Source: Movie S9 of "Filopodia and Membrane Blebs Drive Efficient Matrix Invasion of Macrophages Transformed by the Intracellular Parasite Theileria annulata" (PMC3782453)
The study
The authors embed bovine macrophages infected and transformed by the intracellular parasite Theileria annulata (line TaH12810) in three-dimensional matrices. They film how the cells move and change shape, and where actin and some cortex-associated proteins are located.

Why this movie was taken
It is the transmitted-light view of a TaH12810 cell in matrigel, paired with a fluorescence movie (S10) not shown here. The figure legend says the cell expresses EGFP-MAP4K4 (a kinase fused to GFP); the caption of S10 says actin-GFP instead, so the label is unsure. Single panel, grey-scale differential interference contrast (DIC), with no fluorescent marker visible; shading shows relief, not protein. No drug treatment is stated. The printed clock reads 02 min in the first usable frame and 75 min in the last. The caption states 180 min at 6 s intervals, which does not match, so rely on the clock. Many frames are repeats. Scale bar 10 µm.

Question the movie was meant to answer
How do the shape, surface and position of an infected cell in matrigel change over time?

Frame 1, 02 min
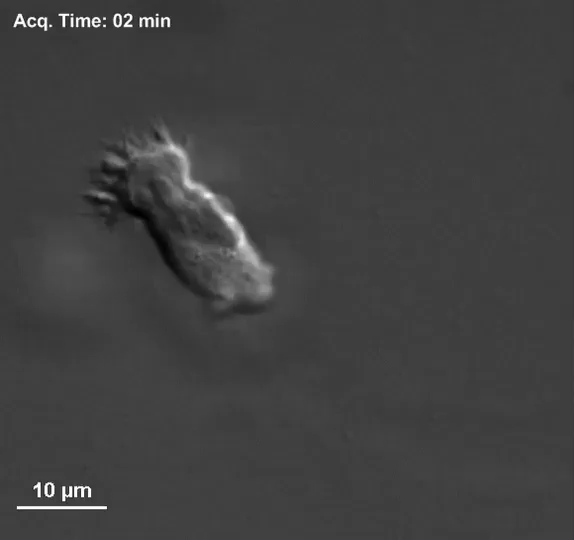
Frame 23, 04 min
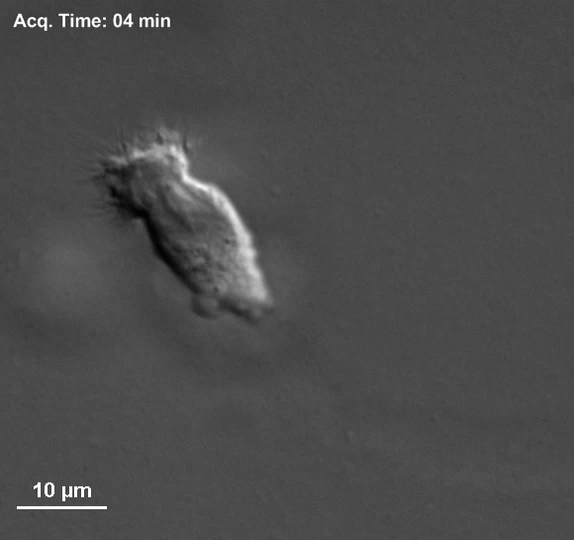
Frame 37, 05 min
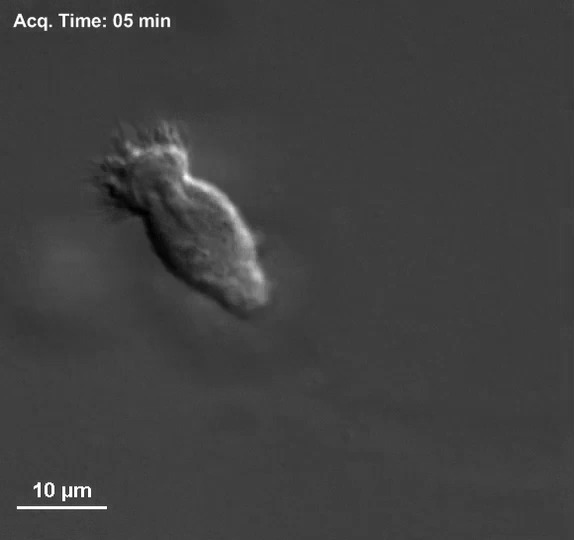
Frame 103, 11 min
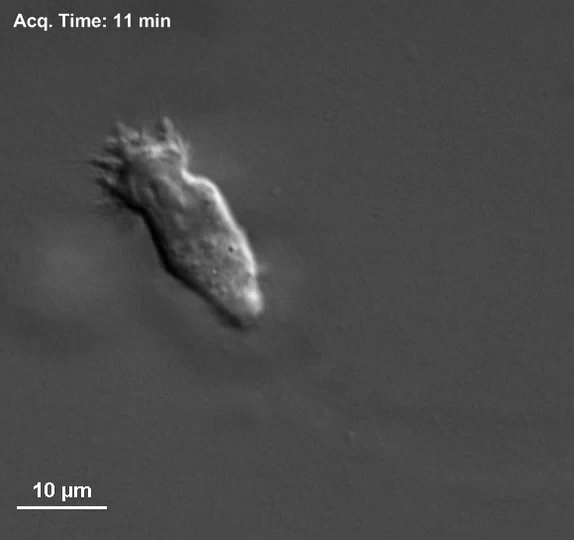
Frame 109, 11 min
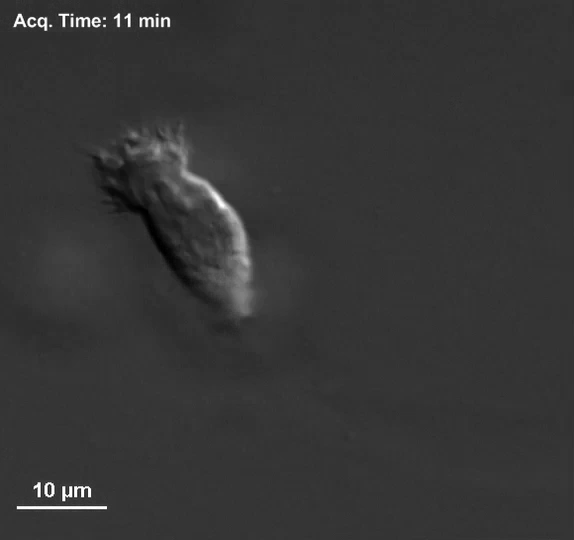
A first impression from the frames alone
Crown-first creep appears to change from moving past the gel to moving along with it after about 46 min. Seen and estimated in the notes: up to 46 min the crown advances almost 2 µm while field marks shift only about 0.3 µm. Afterwards marks near the cell shift in the same direction, about twice as far as distant ones. A simple stage shift should move near and far marks equally. Inference: the crown may have gripped the matrix more firmly and begun pulling gel with it, a slip-to-grip transition. The body also looks shorter and stouter in the later half, which would fit contraction against a gripped front. Few marks, tilt and focus change limit confidence.

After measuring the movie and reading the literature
Gel moves forward with a shortening infected macrophage
In one filmed Theileria-infected macrophage, the surrounding gel moves forward with the cell about six times faster after 46 minutes than before, most next to the cell, but the gel ahead also moves forward (10 of 10 marks), which does not fit a front that grips and pulls the gel back.

The question is whether this infected macrophage, creeping crown-first through matrigel, changes from slipping past the gel to gripping and pulling it. The decisive tests, beads in three dimensions and integrin or ROCK inhibition, cannot be run on this movie, so cause stays untested.

The gel does deform. Between 46 and 62 min the forward shift falls from 8.0 px (0.9 µm) within 4 µm of the body to 3.5 px at 18-27 µm, over 86 marks. A moving stage alone cannot do this. A drag decaying from the body predicts held-out regions better than a uniform or affine shift, and a freely placed late source falls on the body (25 of 25 bootstraps within 130 px). Its decay length reaches the search limit and cannot be separated from an overall drift.

The account of 'before' needs correcting. The clear flank speck had already moved about 0.8 µm by 46 min. Near and far gel both speed up about sixfold afterwards while their ratio stays near two. The early field is weaker and its source is unstable. The crown base stops gaining on the adjacent speck after 46 min, but the front edge in DIC does not, so the end of slip is landmark-dependent.

The cell shortens: in the paired fluorescence movie the rear advances about 40 px and the front about 16, and the body widens.

Crown grip fits poorly. A contracting, gripping front should draw gel ahead of it backward; 10 of 10 marks ahead moved forward, and a crown-pull term added nothing. In S14 the same tracking finds gel behind and at the upper left moving toward the cell, though marks at the top move away; this is a partial control. S5 and S6 show little gel motion. The forward carry is thus seen in 1 of 4 movies.

My preferred reading, at 45%, is that the body in its pore drags and pushes gel as the rear is drawn up. Its main weakness is force balance: gel on all sides moves one way. The blurred neighbour also shifts about 12 px in each axis, so bulk gel motion or neighbour traction is a serious rival, and a grip hidden under drift is not excluded. Focus change weakens the last ten minutes.

The paper uses this movie for MAP4K4 location and reports no gel displacement. Gel displacement around migrating cells is known, nearest in PMC9098560; what is left as new is the cell type, matrigel and timing in one cell.

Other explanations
Crown grips gel and pulls (first reader), about 15%. For: crown base stops gaining on the adjacent speck, cell shortens, field decays from the cell. Against: 10 of 10 marks ahead of the crown base moved forward at 46-62 min, median (-3.0,-4.9) px, median cosine to crown -0.55; 2 of 2 at 46-70 min; a crown-pull term did not improve prediction (1.69 vs 1.67); the source fits the body, not the crown. Not excluded: a grip hidden under bulk drift.
Bulk gel flow or pull by the out-of-focus neighbour, about 28%. For: one-way motion on all sides; neighbour blur moved (-12,-12) px from frame 490 to 790; left-edge marks about 13-14 px by the end. Against: late free fit lies on the filmed cell; neighbour-pull term did not help (1.68 vs 1.67).
Focus or tilt artefact, about 10%. For: specks fade late. Against: gradient already present at 46-62 min with far-gel texture nearly steady, 0.45-0.53. Tilt was not modelled.
Uniform stage shift as whole cause, about 2%. Against: gradient. It may still add an offset.

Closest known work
Nearest: PMC9098560 (opened, passages): bladder cancer cells in 3D collagen, with gel fibre displacement fields, forward at the front during pushing and opposite at the rear in some cells, and long range. Same: gel displacement tied to a migrating cell. Differs: collagen, cancer cells, measured in 3D. Left as new: only the cell type, matrigel, and the timing in one cell.
PMC9395190 (opened, passages): fibroblasts in cell-derived matrix; alternating contraction and extension either side of the nucleus. Differs: oscillating dipoles.
PMC3316584 (opened, passages): all carcinoma lines tested locally contract collagen. Differs: inward.
PMC5354600 (opened, passages): Theileria, TNF and MAP4K4; no gel displacement in the passages returned.
PMC7480866 and PMC11338266 (not opened, abstracts only): push-pull versus rear-squeezing model; gel beads during nuclear passage.

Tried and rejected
Fixed-template tracking saturated late, so sequential tracking was used. DIC segmentation of the rear leaked into the halo, so S10 was used. Pull-to-point terms for crown, body and neighbour gave little or no gain. Convergence points were uninformative for near-parallel vectors. No early source is claimed because the fit moved with outlier handling. Right-edge marks were dropped for fixed dirt. S14 as a control for inward pull is only partial: marks behind and at the upper left move toward the cell, but the three nearest the top (such as (199,57)) and several at the left move away.

